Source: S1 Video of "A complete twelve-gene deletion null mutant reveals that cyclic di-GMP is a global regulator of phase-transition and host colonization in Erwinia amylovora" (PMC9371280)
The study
The authors work on Erwinia amylovora, the bacterium that causes fire blight of apple and related plants. They delete genes for enzymes that make or break down the second messenger cyclic-di-GMP, singly restore some of them, and test surface interaction, biofilm formation, gene expression and virulence.

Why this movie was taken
It shows the wild-type strain, Ea1189; a companion movie shows a mutant lacking 12 cyclic-di-GMP-related genes. Cells carry a plasmid expressing GFP (green), so each bacterium should appear as a green object on a dark background. A suspension adjusted to OD600 0.5 was put into a glass-bottom flow chamber and the base of the chamber was imaged repeatedly straight away, before any flushing or pumped flow. The caption and methods say confocal microscopy; the main text says TIRF. Single panel, 800 by 800 pixels, 126 frames. The printed clock runs from 0 to 21 min 44 s (roughly 10 s per frame if evenly spaced; interval not stated). Scale bar 10 µm.

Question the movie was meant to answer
How do wild-type cells interact with the chamber surface over time after being introduced?

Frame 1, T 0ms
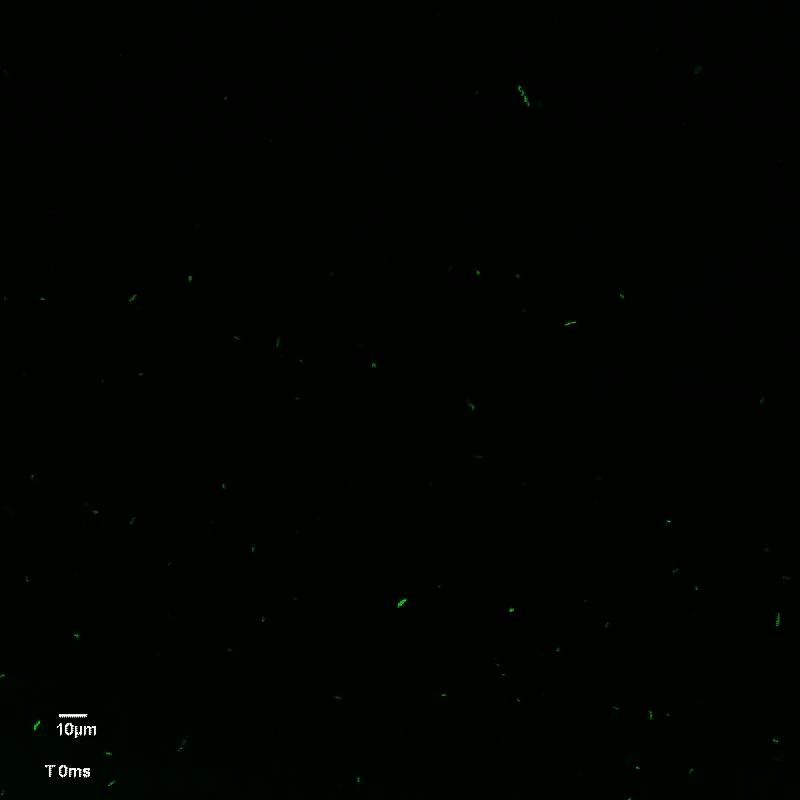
Wild-type *Erwinia amylovora* cells have just entered still medium above glass and are beginning to meet a surface. These rods swim with flagella spread over the cell body. In earlier work on this species, fimbriae aid attachment, and the exopolysaccharides amylovoran and levan, along with cellulose, build the biofilm that helps block host xylem. Cyclic-di-GMP helps govern that switch: diguanylate cyclases make it, phosphodiesterases degrade it, and higher levels generally favour matrix production over swimming. Ea1189 keeps the whole network, so this movie gives the normal course of surface contact against which the 12-gene deletion can be judged. With no pumped flow, cells can reach the glass only by swimming, diffusing, settling or residual drift from loading.

At time zero the surface population is sparse. Several dozen GFP-expressing cells lie scattered, mostly single, at varied orientations, with no microcolonies. A few are bright and probably lie close to the glass; many are faint, probably just above it, though GFP content may also vary between cells. The jagged, elongated outlines of some, including one about 8 µm long, could be cells moving during a line scan, or a chain or dividing pair. One frame cannot separate attached cells from passing ones; persistence in place will.

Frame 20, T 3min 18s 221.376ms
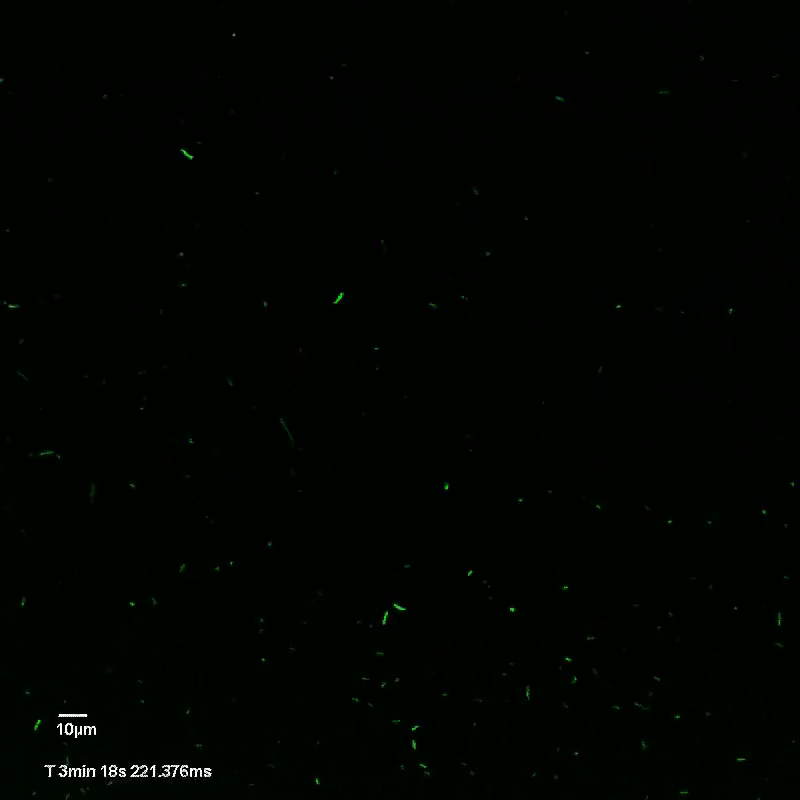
Wild-type cells are now sorting into a few that hold the glass and a majority that visit and leave. Four cells, including three nearer the lower edge, keep the same positions from time zero to 3 min 18 s, so stable attachment began almost at once. Most others, including the 8 µm jagged object, are gone from their spots, which favours motion over a fixed chain for that one.

One bright cell stays at its site but repeatedly changes its tilt. It is probably tethered at one point, by a pole, flagellum or fimbria, and turned by its flagellar motors or Brownian motion; images about 10 s apart cannot tell which.

More cells now lie near the glass, especially in the lower part of the field, probably through swimming and settling, though uneven focus could exaggerate the bias. They remain mostly single. Minutes are too short for growth to explain the rise, and nothing here reports cyclic-di-GMP or matrix directly.

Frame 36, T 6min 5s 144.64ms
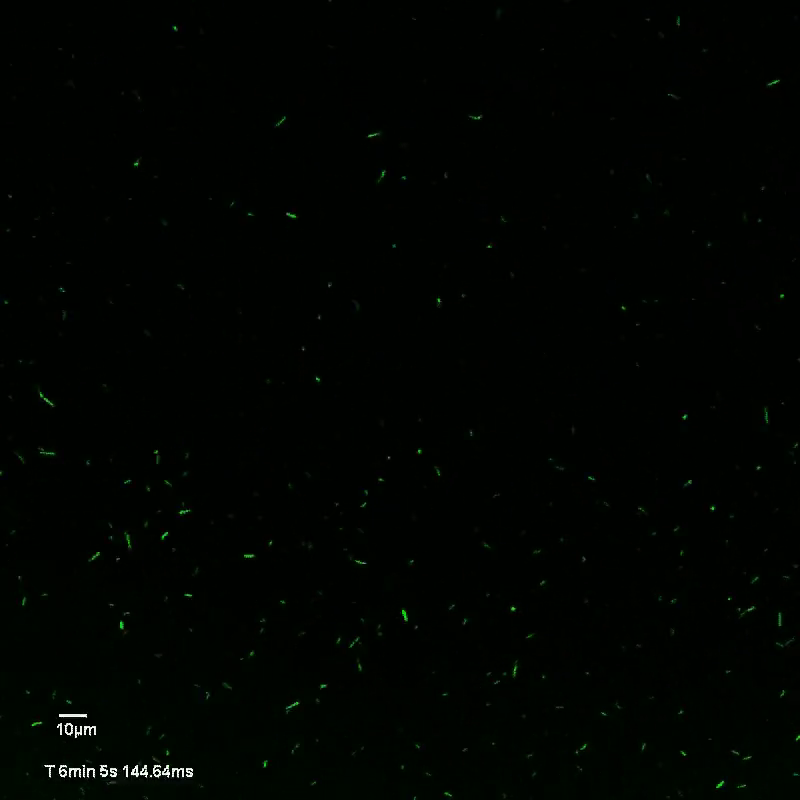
Wild-type cells are still gathering at the glass faster than they commit to it. Many more lie near the surface at 6 min 5 s than at 3 min 18 s, mostly as separate rods, and several earlier holders, including one near the left edge, remain in place. At least two newcomers join them: one in the lower left holds from about 4 min 41 s and another, right of centre, from about 5 min 13 s. Most other bright cells still come and go. One visitor at 3 min 39 s is far longer than a typical rod, a smooth arc of at least 20 µm seen in a single frame; it is probably a filamentous cell, though movement during the scan could stretch it.

The sharpest rise is late. Between 5 min 34 s and 6 min 5 s, a loose group of about a dozen cells appears on the lower left. Their spacing, mixed orientations and speed of arrival argue against division; swimming or a small drift of fluid could have brought them. Whether they stay will separate attachment from a passing visit.

The pivoting cell keeps its site while changing angle, and its centre moves round a point about 2 µm away, less than half its 5 µm length, so the tether probably sits near one pole. A holder near the scale bar, at one angle since time zero, has dropped to level by 5 min 44 s, so persistence need not mean its whole body is stuck down.

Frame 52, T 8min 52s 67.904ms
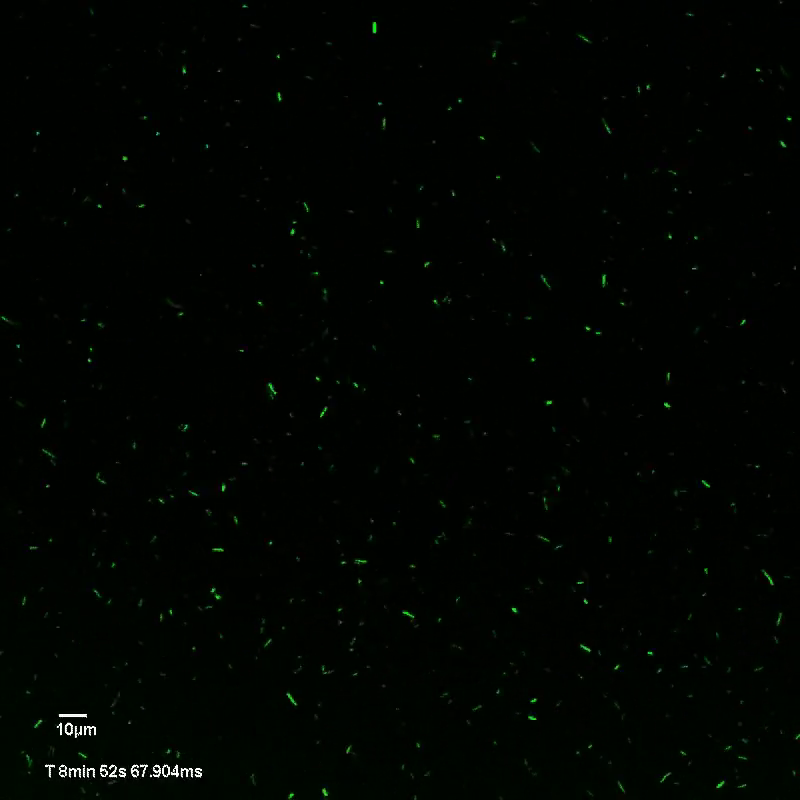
Wild-type cells keep reaching the glass, but most still do not stay, so the attached population grows by slow, individual commitment. The loose group on the lower left had largely dispersed by 6 min 36 s, making it a passing visit rather than the start of a microcolony. Cells near the surface are nonetheless about twice as numerous by 8 min 52 s as at 6 min 5 s, now in the upper half too, so the earlier lower bias is weakening.

Several earlier holders remain. By 7 min 28 s, one cell has settled beside a long-held cell below centre and another in the lower left; both stay, and the latter has a close neighbour by 8 min 20 s. Such pairs could be chance or cell-cell adhesion.

The pivoting cell still turns in place. The holder near the scale bar stays nearly level until about 8 min 20 s, then steepens by 8 min 52 s, so its anchor still lets it turn. A separate rod, about 90 µm away in the lower field, stands almost upright from about 6 min 26 s to 7 min 28 s, swings to an oblique lean by 7 min 49 s and holds it, perhaps because a second contact formed. That would fit a tether becoming firmer attachment, though the cell could also pivot again.

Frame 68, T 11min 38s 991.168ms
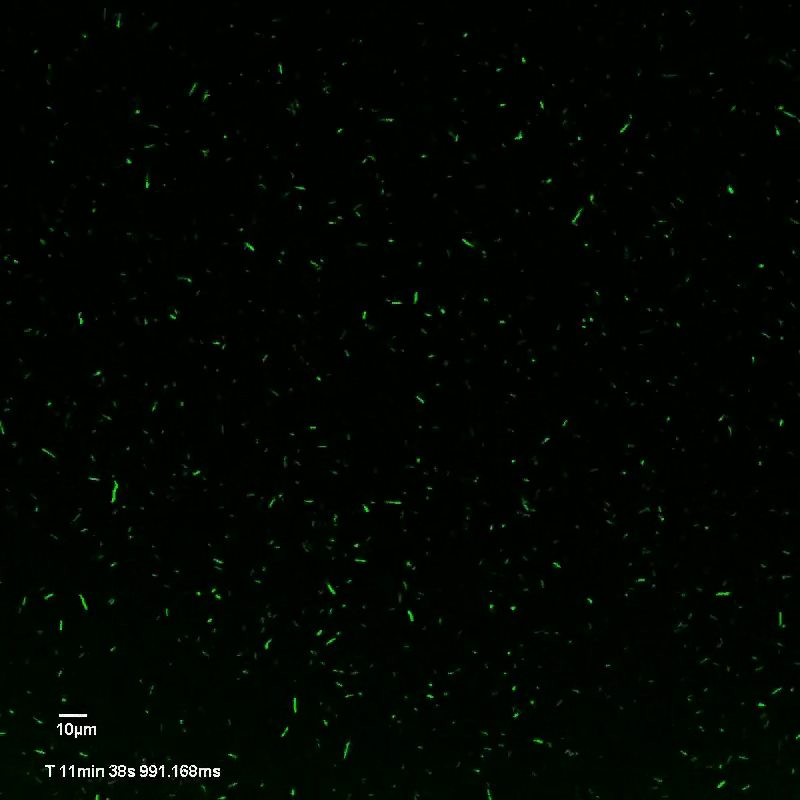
Wild-type cells are now crowding the near-surface layer across the whole chamber floor, and one long-tethered cell appears to turn a point contact into a firm hold. The pivoting cell below centre, which had changed lean by tens of degrees between most frames since time zero, swings for the last time at about 9 min 2 s. From 9 min 13 s it keeps one steep lean, within about 10°, through 11 min 39 s. A second contact, or attachment along the body, would stop the turning in this way. In other bacteria, adhesion to glass strengthens within minutes through several tethers that each bind reversibly (PMC5491521); which structures act here is not shown.

Numbers rise most clearly from about 10 min 15 s, and the upper half fills too, so the early lower bias has faded in visits but less in attachment: most long-term holders still lie low, while bright upper visitors from 8 min 52 s are largely gone. Continued swimming or settling from the unflushed suspension could supply this traffic; division is unlikely to do so this fast.

The left-edge holder, the long-held cell below centre and the close lower-left pair all remain. The neighbour beside the cell below centre is no longer visible, so that pairing did not last. A cell near the right edge still changes angle in place. No microcolony has formed.

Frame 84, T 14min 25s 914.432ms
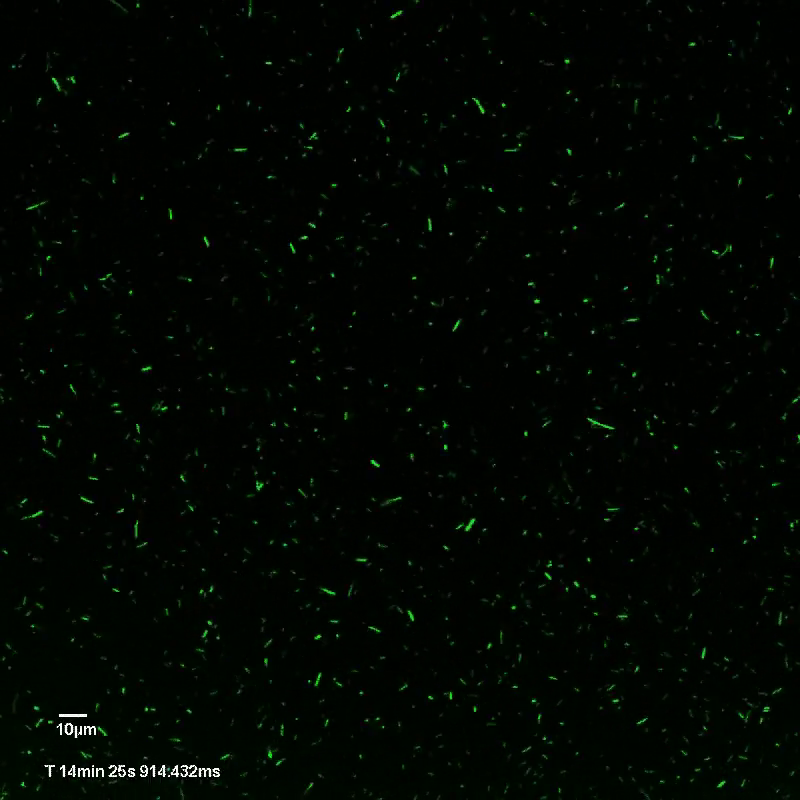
Wild-type cells are still loading the glass, with visitors outnumbering committed cells. By 14 min 26 s the near-surface layer is denser, including the upper half, but most bright cells there differ from those at 11 min 39 s. Short contacts probably still dominate. Long, sometimes curved objects, some about 10 µm, also appear at changing sites. They could be cells swimming during a scan or undivided cells passing by.

Attachment is patchy and reversible. Holders below centre, near the left side and near the right edge keep their sites, showing that the field has not shifted, and the former pivoting cell keeps the lean it adopted earlier. Another rod, below and left of centre, swings from steep at 13 min 2 s to shallow by 13 min 23 s, is steep again at 14 min 5 s and shallow at 14 min 26 s, while its lower end stays almost fixed: a polar tether that has not firmed up. The close lower-left pair breaks up between 13 min 34 s and 13 min 44 s after more than five minutes together, so even a lasting pair can come apart. An upright lower-field cell, steady until 13 min 2 s, then disappears, while another appears about 12 µm away and stays. That could be release and reattachment, or simply a replacement. No microcolony has formed.

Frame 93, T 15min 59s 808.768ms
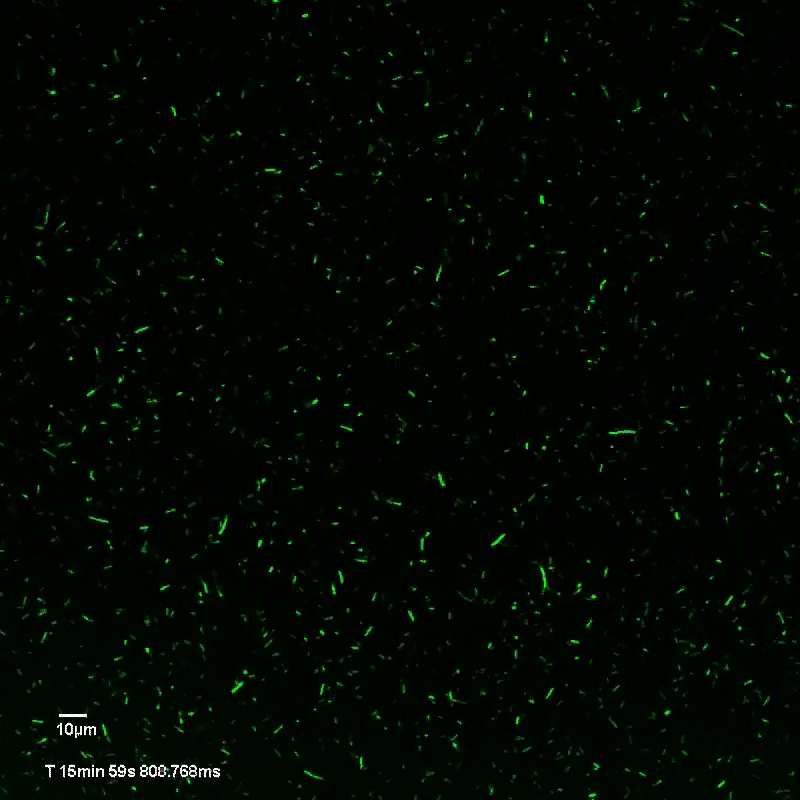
Wild-type cells are now fixing individually to the glass with contacts of differing firmness, beneath a modestly denser crowd of visitors. In the lower half, two cells below centre keep both position and angle throughout, as expected for attachment along the body or at several points. One of them is the former pivoting cell. A third, nearer centre, holds a shallow tilt until about 15 min 28 s, then tips the opposite way by 15 min 38 s without leaving its site. The right-edge holder, at nearly one angle since time zero, leans over by about 30° between 14 min 57 s and 15 min 28 s, so a long hold can still loosen. A cell beside the scale bar has become steeper, and the rod that swung about its lower end earlier still changes lean. Brownian motion or flagellar torque could turn any of these.

One object about 10 µm long, right of centre, shifts by about 10 µm and turns until about 15 min 18 s, then from 15 min 28 s stays within a micrometre or two. It is probably one long or undivided cell that lingered and then took hold, so not all long objects are scan-smeared swimmers. A thread of nearly 30 µm at upper left appears only at 14 min 47 s, too briefly to tell a filament from movement during the scan. Most bright upper-field visitors have gone, and no microcolony has formed.

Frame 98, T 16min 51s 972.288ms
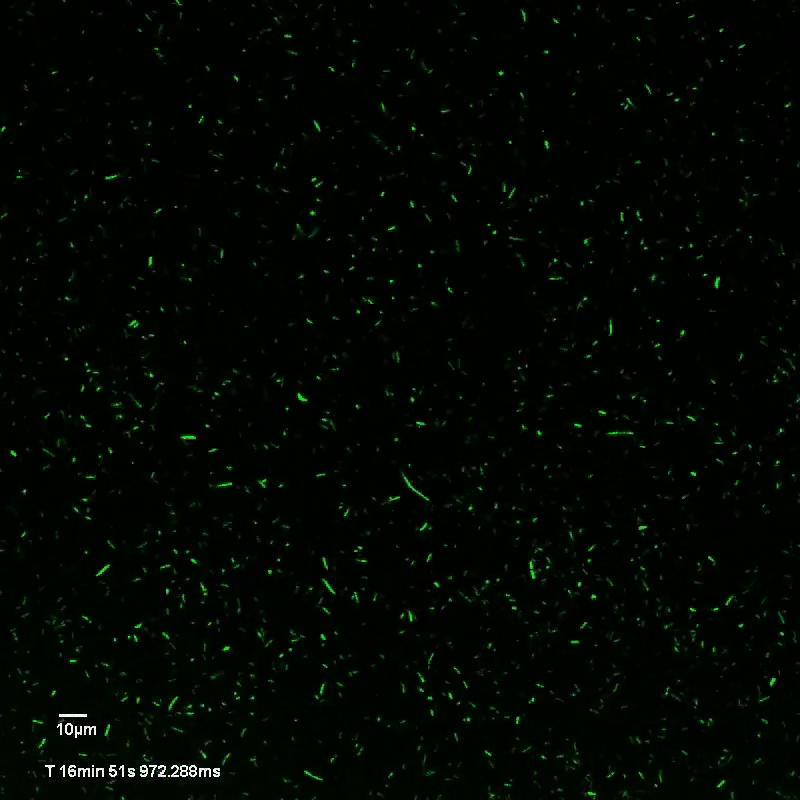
Wild-type cells keep testing the glass through contacts that last seconds to minutes, while only a few hold through the whole interval. In the lower field, several holders keep both site and angle. The holder near the scale bar keeps its site but leans the opposite way by 16 min 52 s, so its anchor still allows turning.

One bright cell left of centre may be caught in the act of settling. It shifts a few micrometres and changes tilt until about 16 min 21 s, then barely moves. Cells above and below it show the other outcome: one rod keeps its place for about 20 s, then is gone by 16 min 31 s, so a short dwell is not commitment.

The long cell right of centre keeps the site it took at 15 min 28 s with only slight tilting, now for over 80 s, perhaps through added contacts. A second long, curved cell near centre appears at 16 min 42 s and is still there 10 s later. Crowding has changed little, and no microcolony has formed.

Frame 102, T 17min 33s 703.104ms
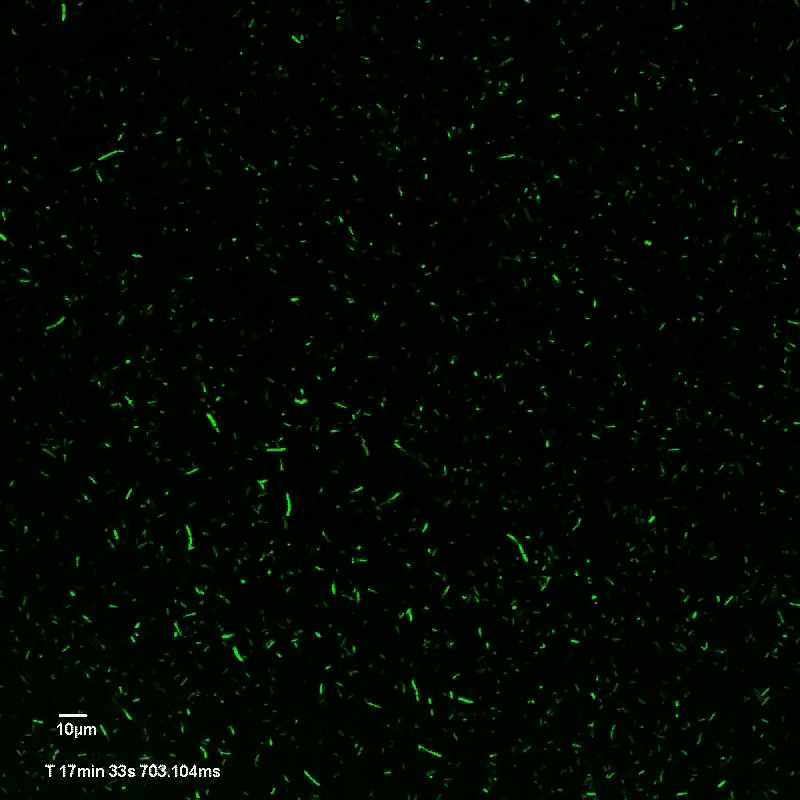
Wild-type cells show more clearly that staying near the glass is not the same as being fixed to it. Several very long, probably undivided cells linger without anchoring. The curved one near centre creeps about 11 µm in the half minute from 16 min 52 s, then partly fades at 17 min 34 s as though it rocks away from the surface. Another, below and right of centre, creeps about 9 µm in a broadly similar direction, far slower than typical swimming. High drag, weak shifting contacts or a faint residual drift could explain such motion; nearby holders do not move. The long cell right of centre, whose contacts I thought were firming, tilts, shifts and is not visible at 17 min 34 s, so that hold had loosened.

The settling cell left of centre keeps its site but still tilts, suggesting a tether. Below it, a bright rod arrives by 17 min 2 s, shifts slightly, then stays. A small V-shaped pair farther down keeps its place throughout, and the holder near the scale bar has flipped its lean again. Crowding is little changed, and no microcolony has formed.

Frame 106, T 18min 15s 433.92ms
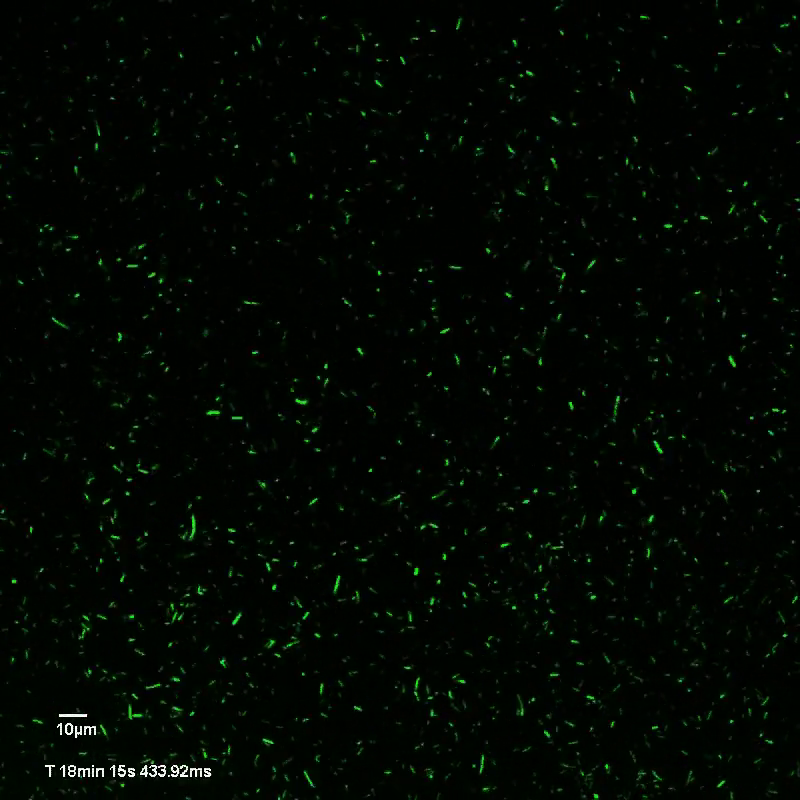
Wild-type cells are showing how a hold on the glass can stay flexible before it firms up, while two of the drifting long cells prove temporary. One bright rod left of centre keeps its upper end almost fixed at 17 min 44 s, swings from steep to level by 17 min 54 s, then holds that angle to 18 min 15 s. If it is the same cell, a polar tether probably let it turn until a second contact formed. Farther down, another rod tips past upright to the opposite lean without leaving its site. Cells below centre and near the lower edge keep both site and angle.

The lingering long cells differ. The curved one near centre is gone by 18 min 15 s, and the one below and right of centre rotates slowly before leaving. Right of centre, a cell about 9 µm long lies level at 17 min 44 s, is oblique 10 s later and stands upright by 18 min 5 s, then stays so, probably caught near one end. It may be the long cell that dropped from view at 17 min 34 s, returned to the glass. Another, about 8 µm long at left, rocks within a few micrometres throughout, so length does not prevent tethering. Crowding is little changed, and no microcolony has formed.

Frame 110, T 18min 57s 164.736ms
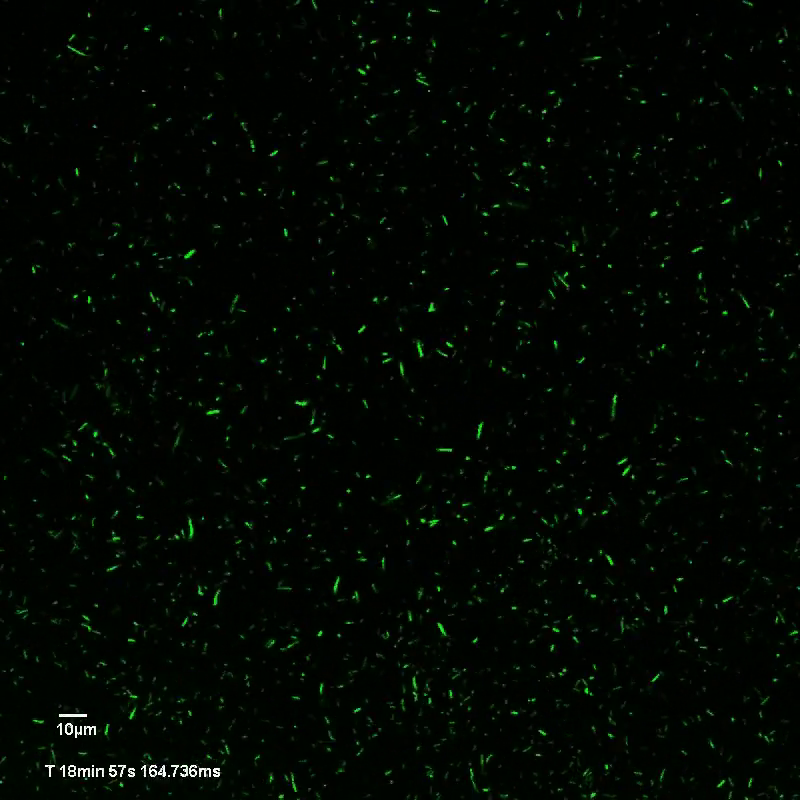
Wild-type cells are now showing both outcomes of a point contact: one hold has firmed up, while another still swivels. The rod left of centre that swung level by 17 min 54 s keeps that site and angle through 18 min 57 s, supporting a second contact or attachment along its body. A neighbour about 30 µm away keeps its site but goes from level to steep and back, as a tethered cell would under Brownian or flagellar torque.

Long cells can hold too. The one at left still rocks in place, and the upright one right of centre, about 8 µm long, barely tilts for 42 s. A far longer, fainter cell arrives at left by 18 min 36 s: a bright stretch of about 11 µm continues as a thread that makes it nearly 30 µm, so it is probably an undivided filament with most of its body above the glass. It then shows only the bright stretch, whose upper end stays almost fixed while the rest tilts from vertical by 18 min 57 s.

Two rods right of centre, about 10 µm apart at 18 min 26 s, end nearly parallel and about 4 µm apart. The lower one turns and shifts toward the upper, perhaps by chance; only a lasting pair would suggest adhesion. Most upper-field visitors have been replaced, and no microcolony has formed.

